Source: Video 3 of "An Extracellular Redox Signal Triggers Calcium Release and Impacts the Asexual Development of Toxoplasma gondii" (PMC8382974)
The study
The authors grow T. gondii tachyzoites (RH strain) inside human foreskin fibroblasts, and use genetically encoded calcium and redox sensors, drugs and mutants to test whether and how the intracellular parasites respond to oxidation.

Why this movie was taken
It is one of several live recordings of infected cells given hydrogen peroxide, here at high multiplicity of infection (MOI 5). The parasites (RH-GFP-T2A-jRCaMP1b line; the caption does not name the line) make GFP and the red calcium sensor jRCaMP1b (brighter when calcium rises). GFP is the reference for separating parasite or vacuole movement from calcium signal. Left panel: GFP (green); middle: jRCaMP1b (red); right: merge. Live widefield imaging, 60x oil objective, 37°C. H2O2 (100 µM) is added at 00:30. The printed clock (min:s) runs from 00:00 to 07:46, about 2 s per frame over 234 frames. Scale bar 5 µm.

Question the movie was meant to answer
Do the parasites' calcium signal, position or behaviour change after hydrogen peroxide is added outside the host cell, and if so when and in which parasites?

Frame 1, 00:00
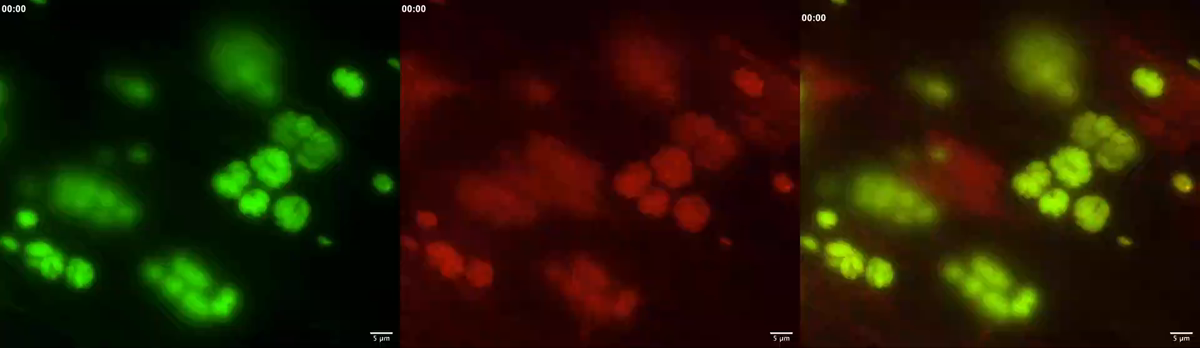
Toxoplasma tachyzoites are growing inside human fibroblasts, each clutch enclosed in a parasitophorous vacuole where daughters form by endodyogeny and often stay joined as rosettes. The compact, lobed clusters here fit several rounds of division, and the several vacuoles lying side by side fit heavy infection, though host cell borders are not visible. Some vacuoles are blurred because they lie at other depths in the host layer.

From other work, resting tachyzoites keep cytosolic calcium low by pumping it into stores and out of the cell. A rise activates calcium-dependent kinases that drive microneme secretion, motility and egress. Peroxide added outside must pass the host's membrane and antioxidant defences, the vacuole membrane and the parasite's own peroxidases, so the test is whether oxidation still reaches this calcium switch.

Thirty seconds before peroxide, the parasites look settled: jRCaMP1b is dim and fairly even across the clusters, with its outline matching GFP, as expected at resting calcium. One small, isolated parasite or vacuole has a higher jRCaMP1b-to-GFP balance, perhaps from slightly raised calcium or uneven expression. Diffuse signal in the sensor channel where GFP is absent probably comes from host autofluorescence, so it should not be read as parasite calcium. A single frame cannot show motility.

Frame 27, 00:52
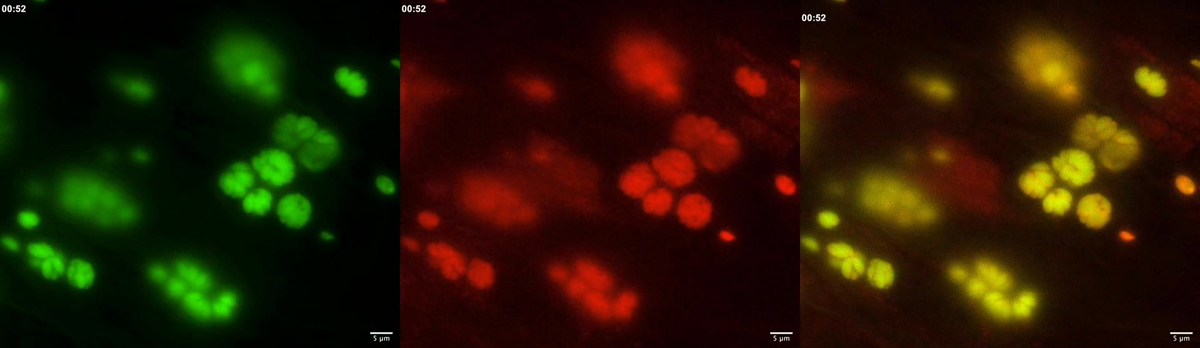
Cytosolic calcium is probably rising in parasites across many vacuoles, within about 20 seconds of peroxide. jRCaMP1b climbs most clearly from 00:34 to 00:52 while GFP stays nearly level and the diffuse host signal fades, so focus or a brighter lamp is a poor explanation. The response is uneven: relative to GFP, the large, deeper vacuole, the lobed cluster and the central rosettes gain by more than a third, while the vacuoles at the far edge of the group gain by about a quarter or less, perhaps because peroxide entry, antioxidant capacity or calcium stores differ.

Peroxide cannot explain all of it. Two small, isolated parasites or vacuoles had already brightened by 00:18 and kept climbing, and the deeper vacuole and central rosettes were edging up before 00:30, so spontaneous calcium activity may contribute; blue-light photoswitching is less likely, because it was not seen in jRCaMP1 sensors (PMC4846379). The wider brightening at 00:18 to 00:20 is different: sensor-free host brightened with the parasites and both fell back, so it was flicker.

The rosettes remain intact and no parasite leaves, so any calcium rise here precedes, or falls short of triggering, egress. Its source, stores or influx, cannot be told from these frames.

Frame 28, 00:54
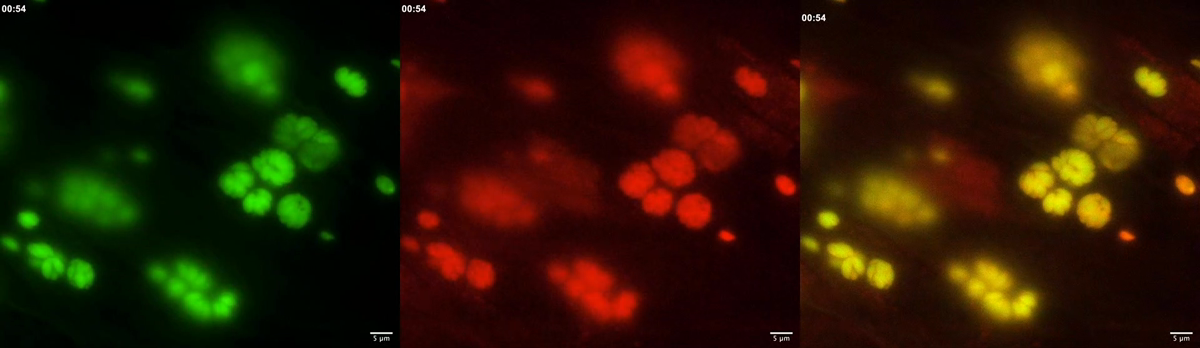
The parasites show no calcium change that can be trusted in this single 2-second step. jRCaMP1b brightens together in the lobed cluster, the paired neighbours, the nearby deeper vacuole and the central rosettes while GFP stays level, but faint parasite-free areas among them brighten too, and host cytoplasm carries no sensor. The blurred, deeper vacuole beyond the central rosettes and the empty host around it do not change, so the gain follows a region of the field rather than any one vacuole or host cell. The same kind of step appeared and reversed at 00:18 to 00:20, before peroxide, so this is best read as flicker confined to the sensor channel.

That matters because sister tachyzoites share cytoplasm within a vacuole in other work, but separate vacuoles do not, even inside one host cell (PMC5477499). Near-simultaneous brightening of many vacuoles should therefore not be taken for calcium passing between parasites.

The slower rise up to 00:52 is neither strengthened nor undone. The parasites keep their positions and rosette shapes, with no sign of motility or egress yet.

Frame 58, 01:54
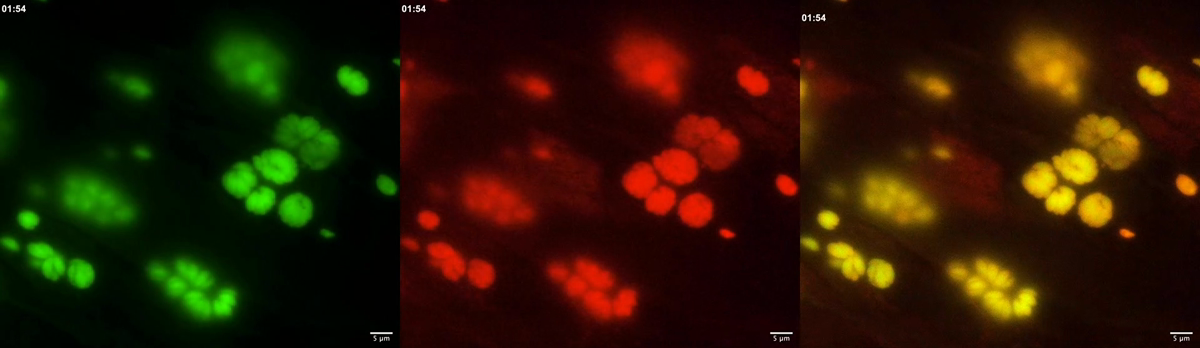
Parasites in most vacuoles probably keep their calcium raised and slowly deepen the rise over this minute rather than firing a brief spike. The 00:54 brightening is gone by 00:56, confirming it as flicker. From that settled level jRCaMP1b climbs gradually, most visibly from about 01:24, and gains roughly 10 to 20 percent on GFP in the central rosettes, the dimmer rosettes adjoining them, the two-lobed vacuole and the deeper vacuoles. Calcium entry or store release may therefore be outpacing removal, perhaps because oxidation impairs the pumps, though this is a guess.

The lobed cluster set apart takes part in this climb to a similar extent, so it is not a weak responder. The rise is still uneven: the small, compact vacuole near the paired neighbours gains most, and a parasite or small vacuole at the edge of the view barely changes. Individual parasites become clearer in the lobed cluster and the deep vacuole in both channels, which fits a small focus shift more than parasites separating, and makes small intensity changes less secure.

Rosettes keep their places and no parasite leaves, 84 seconds after peroxide. If calcium is raised, it has not yet triggered visible motility or egress.

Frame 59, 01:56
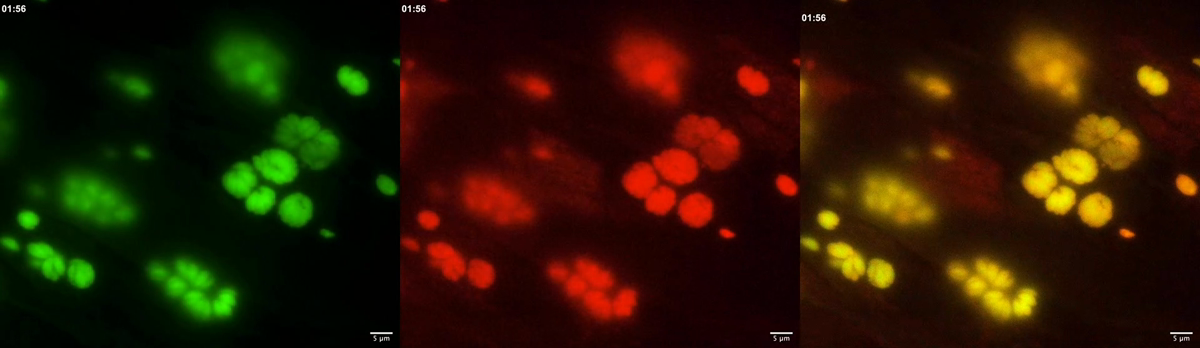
The parasites show no clear change over these two seconds. jRCaMP1b and GFP stay nearly level in the central rosettes, the deeper vacuoles and the isolated parasites, and the small differences are no larger than frame-to-frame flicker. If calcium is raised, it is holding on this timescale, with no new spike or fast wave passing between vacuoles.

The difference between vacuoles also persists: the isolated oval parasite or small vacuole beside the central group keeps a much higher jRCaMP1b-to-GFP balance than the nearby two-lobed vacuole. Higher calcium could explain this, but so could differences in expression or a pH or oxidation effect on either fluorophore, so the balance alone does not rank their calcium levels.

Parasites keep their places within intact rosettes, so 86 seconds after peroxide there is still no visible motility or egress.

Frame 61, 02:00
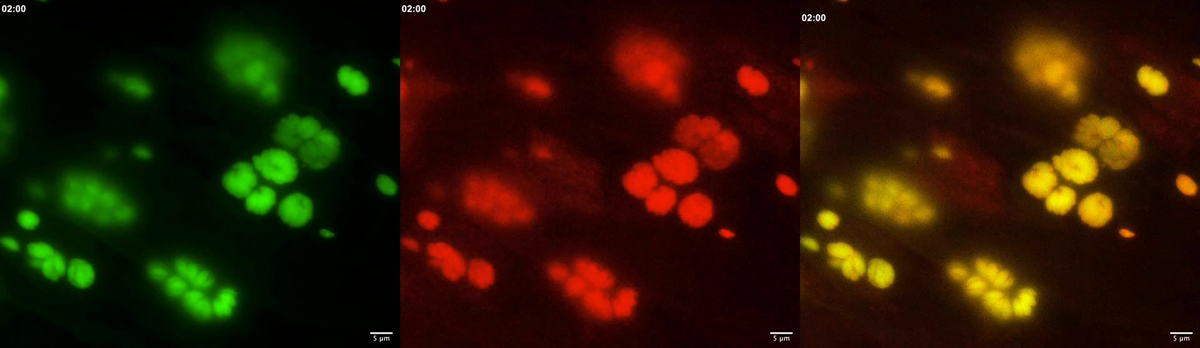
The parasites show no lasting calcium change over these four seconds, and the central rosettes hold the jRCaMP1b level they had reached. At 01:58 the sensor brightens together in the rosettes, the lobed cluster set apart, the deeper vacuoles and the vacuoles at the edge of the group, then falls back by 02:00 while GFP stays nearly level. Parasite-free host brightens and fades with them, and separate vacuoles at different depths are unlikely to release and clear calcium in such unison, so this is flicker confined to the sensor channel, like that at 00:54.

Stable GFP therefore does not rule out flicker in the sensor channel, and a single bright frame says nothing about calcium. The gradual climb in the rosettes and lobed cluster is sturdier because it built up over many frames, while the host signal was fading.

Ninety seconds after peroxide, rosettes remain intact and no parasite visibly moves out.

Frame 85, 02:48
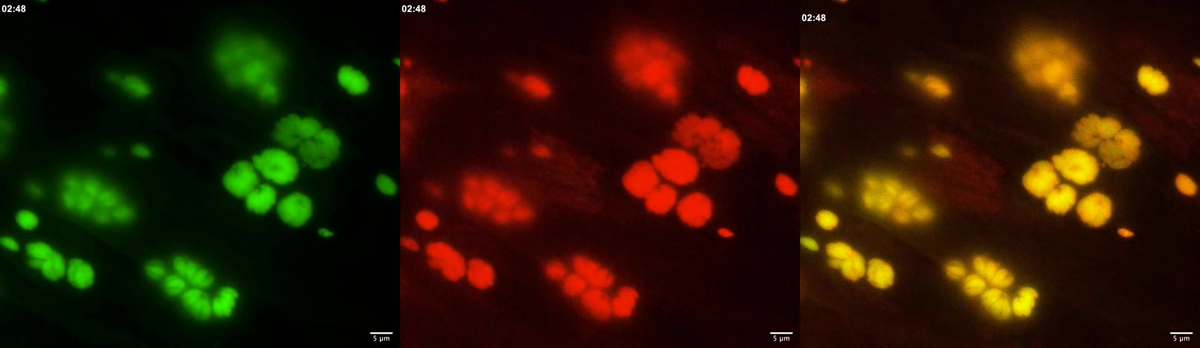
Parasites in the vacuoles that had gained least now probably catch up in the slow calcium rise. Over these 48 seconds jRCaMP1b gains about 10 to 15 percent on GFP in the paired neighbours and the small, compact vacuole beside them, and somewhat less in the deeper vacuoles, while GFP stays roughly level. The lobed cluster and the central rosettes creep up by only about 5 percent. The spread is gradual, with no spike or visible wave, which fits each vacuole slowly losing control of calcium as oxidation builds, though delayed peroxide entry and a slow drift in the sensor channel remain possible.

In the deeper vacuole near the lobed cluster, individual parasites become distinct in both channels, so focus is still drifting and some brightening there is optical. The diffuse host signal does not rise with the parasites, which argues against a brighter lamp. In the central rosettes the sensor signal is nearing the top of its displayed range, so their smaller gain may be partly hidden.

Parasites stay within intact rosettes 138 seconds after peroxide. If calcium is raised, it probably remains below the egress threshold, or other signals needed for egress are missing.

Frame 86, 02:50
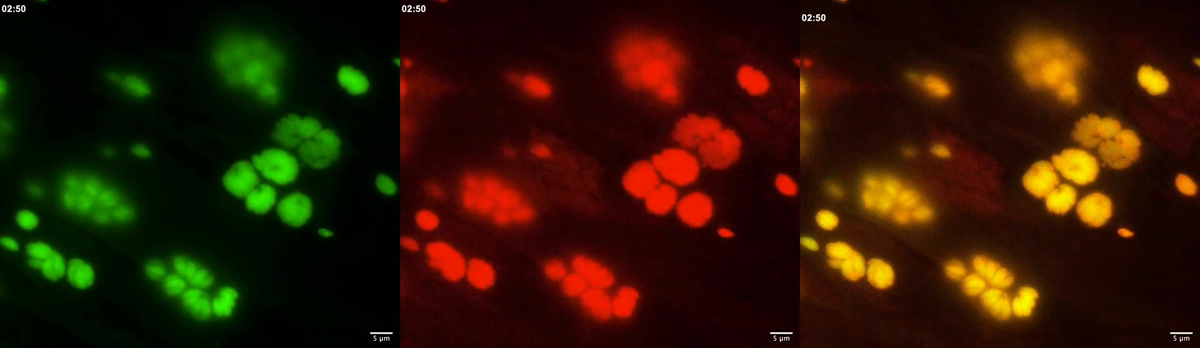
The parasites show no calcium change that can be trusted over these two seconds. jRCaMP1b brightens together in the lobed cluster, its paired neighbours, the deeper vacuole and the central rosettes, shifting all of them toward the sensor while GFP stays level. But the faint signal in the parasite-free host areas between them lifts too, and host cytoplasm carries no sensor. A step shared by separate vacuoles and sensor-free host is better explained by flicker in the sensor channel, like that at 01:58, than by simultaneous calcium release. A small real rise could be hidden beneath it, and only a gain that persists in the parasites after the host signal settles would show one.

The slow climb described up to 02:48 is neither strengthened nor undone by this step. Parasites keep their places within intact rosettes, with no visible motility or egress 140 seconds after peroxide.

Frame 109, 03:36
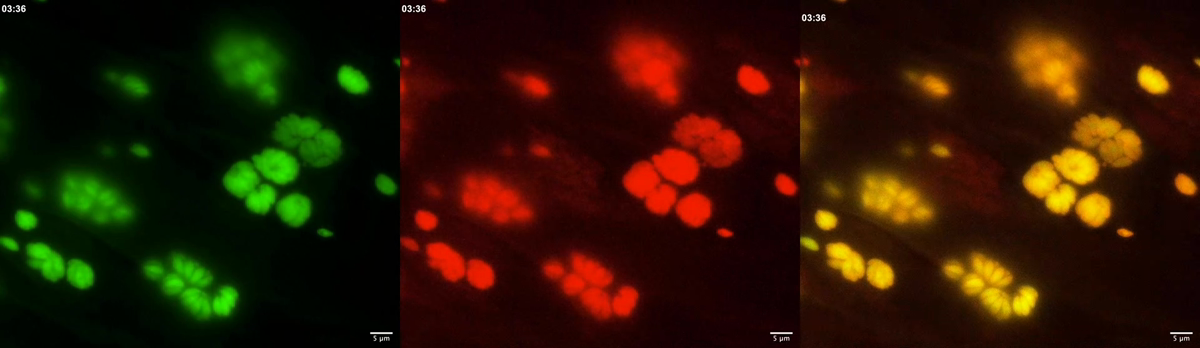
Parasite calcium probably approaches a plateau over these 46 seconds. The 02:50 brightening fades by about 02:56 in parasites and host alike, so it was flicker. Compared with 02:48, the lobed cluster is almost unchanged, while the dimmer rosettes adjoining the central group, the deeper vacuoles and the paired neighbours still gain a few percent, more slowly than before, against a slightly fading GFP. The climb is therefore slowing rather than reversing.

A plateau would mean that entry or release is now nearly balanced by pumping into stores and out of the cell. The central rosettes, the two-lobed vacuole and the paired neighbours cannot test this well, because parts of them have reached the top of the displayed sensor range and a further rise would be hidden. The lobed cluster and the adjoining rosettes are mostly below it, so their slowing is the better evidence.

Parasites in the deeper vacuole become more distinct without changing places, which fits refocusing rather than separation. Rosettes remain intact, with no visible motility or egress 186 seconds after peroxide.

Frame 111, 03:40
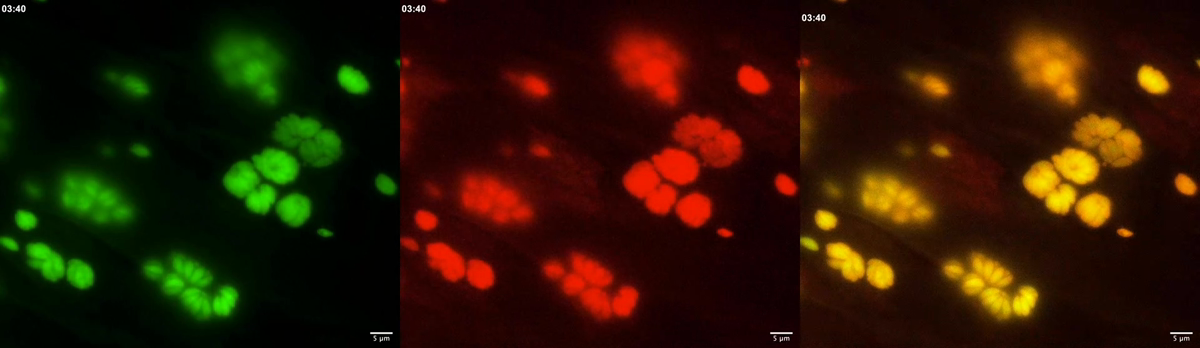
The parasites show no calcium change over these four seconds, which is consistent with the levelling off proposed at 03:36 but too short to test it. At 03:38 jRCaMP1b brightens in the lobed cluster, its paired neighbours and the nearby deeper vacuole, then falls back by 03:40 while GFP stays nearly level. Separate vacuoles would not be expected to release and clear calcium together this quickly, so this is the same sensor-channel flicker seen at 01:58.

The dimmer rosettes adjoining the central group are useful here because most of their sensor signal is below the display's ceiling, so a strong rise would show, and they end where they began. The central rosettes and the two-lobed vacuole are at the ceiling over much of their area and could still hide one.

Parasites hold their places within intact rosettes, with no visible motility or egress 190 seconds after peroxide.

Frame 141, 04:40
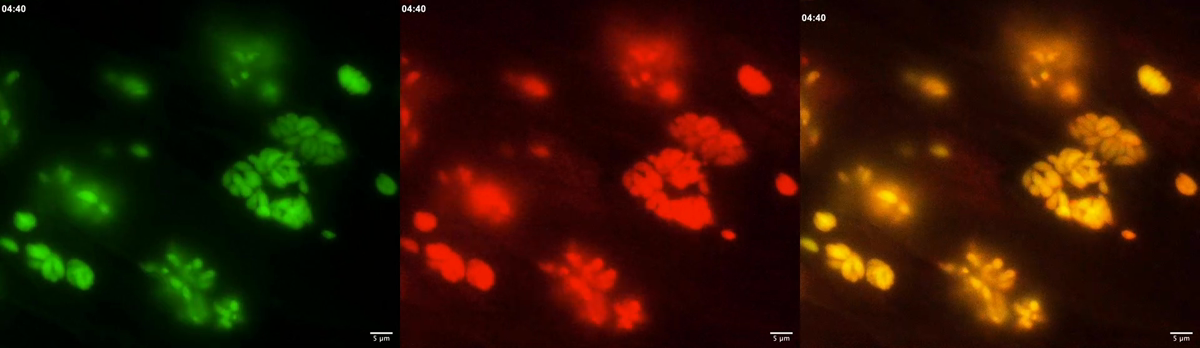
Parasites have become motile and are beginning egress, about four minutes after peroxide, and in several vacuoles a steeper sensor rise comes first. In the deeper vacuole near the lobed cluster, jRCaMP1b climbs by more than a tenth from 04:14 to 04:22 while GFP dips slightly, and its parasites shift by about 04:26. A small isolated parasite rises over the same seconds. Within the lobed cluster, the upper lobes gain about a fifth by 04:28 and loosen, while the last lobe rises only by about 04:32 and splays after it. These gains persist and differ between neighbours, unlike the 04:10 brightening, which host shared and which reversed at once. Calcium has therefore probably crossed the egress threshold vacuole by vacuole.

In the central group the smallest rosette changes shape from about 04:22, one parasite slides out beside another rosette by 04:30, and by 04:40 the rosettes open into distinct parasites around the gap between them. The other deeper vacuole breaks up from 04:34. The paired neighbours, isolated oval and two-lobed vacuole stay in place, so refocusing cannot explain this.

In other work, calcium triggers secretion of the perforin PLP1, which opens the vacuole membrane (PMC6294395); neither is visible here.

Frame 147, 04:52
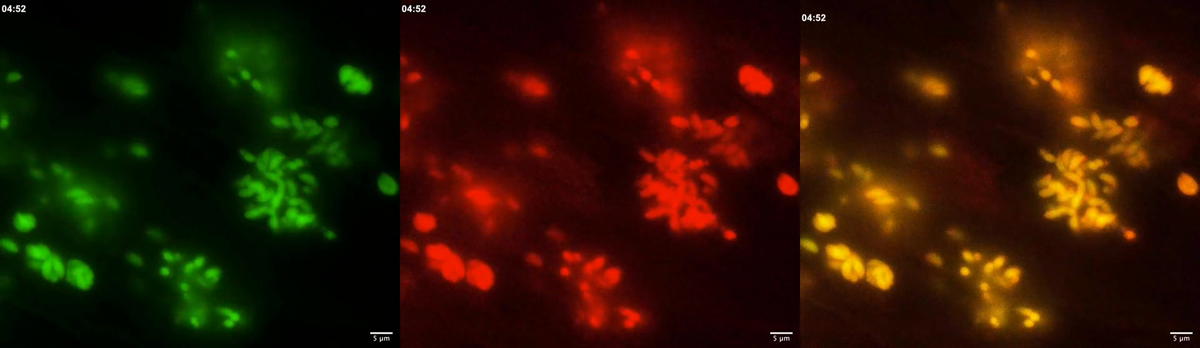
Egress now sweeps through the central rosettes. Their parasites glide a few micrometres into the gap between them by 04:44, then pull apart into separate, curved cells by 04:52. The adjoining rosettes, which gained only about 5 percent in sensor signal up to 04:40, loosen from about 04:42 and string out, partly leaving focus.

The lobed cluster and deeper vacuole scatter further into single parasites. Movement into the gap probably means the vacuole membranes have opened, but without a membrane or host marker, exit from the host cell cannot be confirmed.

A clear sensor step is not visible in the central rosettes as they move, but much of their signal is at the display's ceiling, so one would be clipped. The two-lobed vacuole, still closed, gains a little around its unclipped rim from 04:46 with GFP level. That could be the start of a calcium rise, although sensor-channel haze beside it brightens too. Mismatched edges between channels probably reflect movement between exposures, not calcium differences within parasites.

The paired neighbours and isolated oval stay put despite bright sensor signal, so brightness alone still does not predict egress.

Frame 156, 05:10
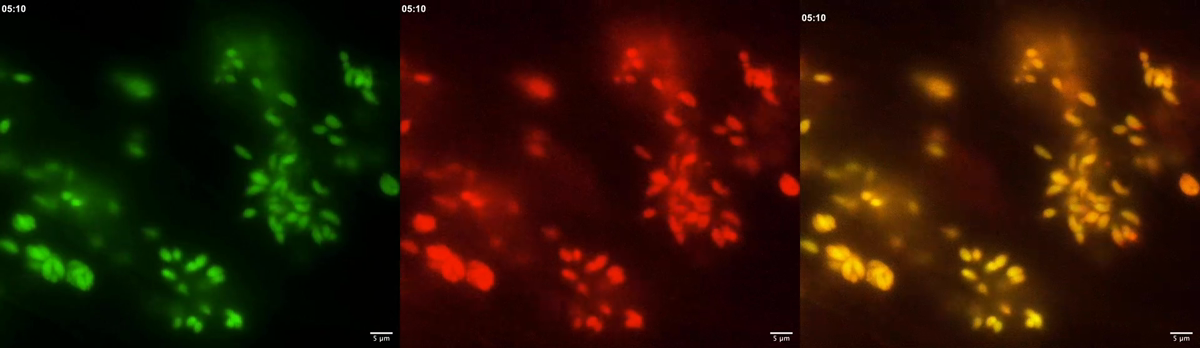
Egress now reaches the two-lobed vacuole, which had held its shape until 04:52. It begins to deform around 04:58, and by 05:04 to 05:10 its parasites separate, with one extending from each end. Its jRCaMP1b was already at the display's ceiling over much of its area, so the absence of a distinct spike means little. The isolated oval stays put despite its higher sensor-to-GFP balance, so that balance does not predict who leaves; threshold, maturity or local host conditions may differ.

The central rosettes continue to disperse into single parasites. One from the adjoining rosette travels toward the deeper vacuole at roughly half a micrometre per second, then stops by about 05:04. Its directed, stop-and-start path fits gliding, in other work driven by the parasite's actin-myosin motor, better than passive drift. Its sensor-rich leading end probably reflects movement between exposures.

The lobed cluster's parasites are now well spaced and slow-moving. Many parasites linger nearby, so vacuole breakdown is likely, but host exit remains unproven. The paired neighbours still hold together.

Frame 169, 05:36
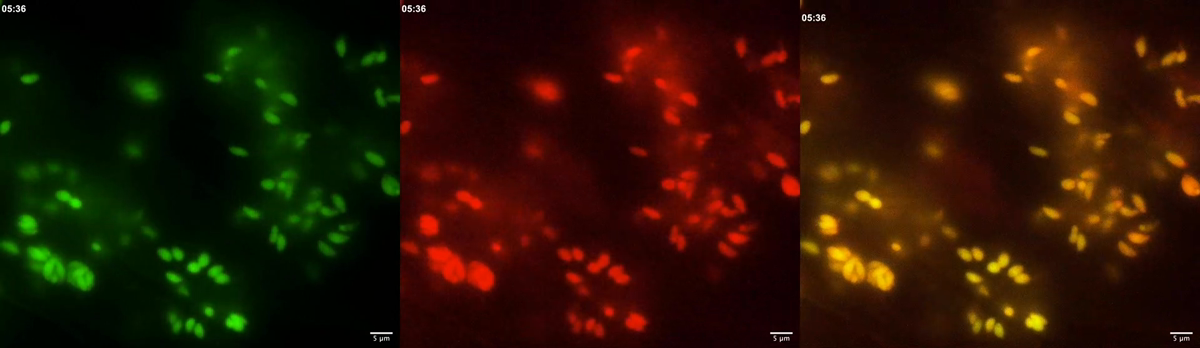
Egress is now clearing the two-lobed vacuole, and the central group keeps thinning. The two-lobed vacuole's parasites fan out from about 05:18 and separate by 05:24. By 05:36 only a few spaced singles and pairs remain there. Fewer parasites are visible centrally as well. Signal falls in both channels, which fits cells leaving the focal plane or field better than selective calcium loss.

One parasite between these groups glides steadily toward the isolated oval, covering about 12 µm in 26 seconds, or roughly half a micrometre per second. Another at the central group's edge moves quickly around 05:14, pivots, then nearly stops. Such varied paths suggest individually powered motility rather than flow or bulk drift. Parasites still in focus keep their GFP, so peroxide has not simply lysed them.

The lobed cluster's parasites barely move despite being separated, so dispersal need not mean sustained gliding. Meanwhile the sensor-bright paired neighbours and isolated oval stay intact over five minutes after peroxide.

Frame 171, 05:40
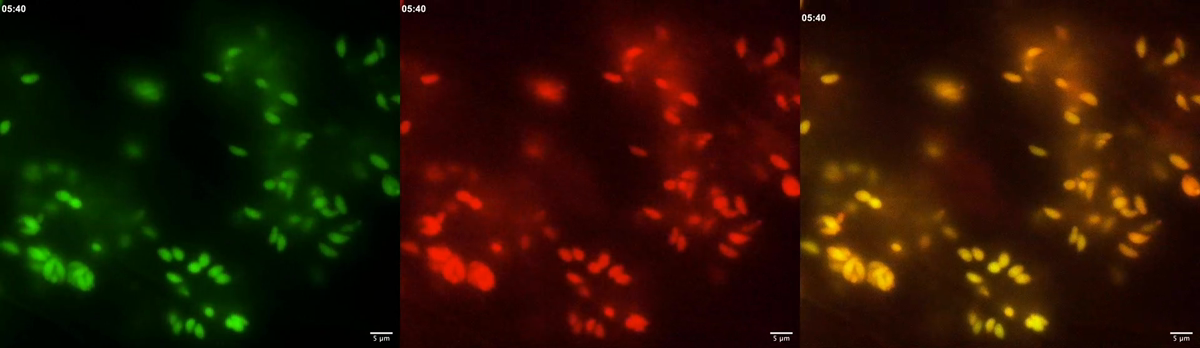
Egress probably now begins in a small, compact vacuole near the paired neighbours, which had kept its shape until 05:36. By 05:38 a slender extension appears on one side, and by 05:40 it reaches further out while the rest of the cluster changes shape, as if one parasite is gliding out ahead of its sisters. The extension looks richer in jRCaMP1b than in GFP, but movement between exposures could cause this, so it is not evidence of a calcium spike. Focus drift is unlikely because the adjacent paired neighbours are unchanged.

Among parasites already free, behaviour is mixed. The one gliding toward the isolated oval slows markedly beside it, and one of a touching pair pivots and separates from its partner. Most others barely move.

Release therefore remains asynchronous more than five minutes after peroxide, which fits vacuoles reaching an egress threshold at different times. The paired neighbours and isolated oval still hold.

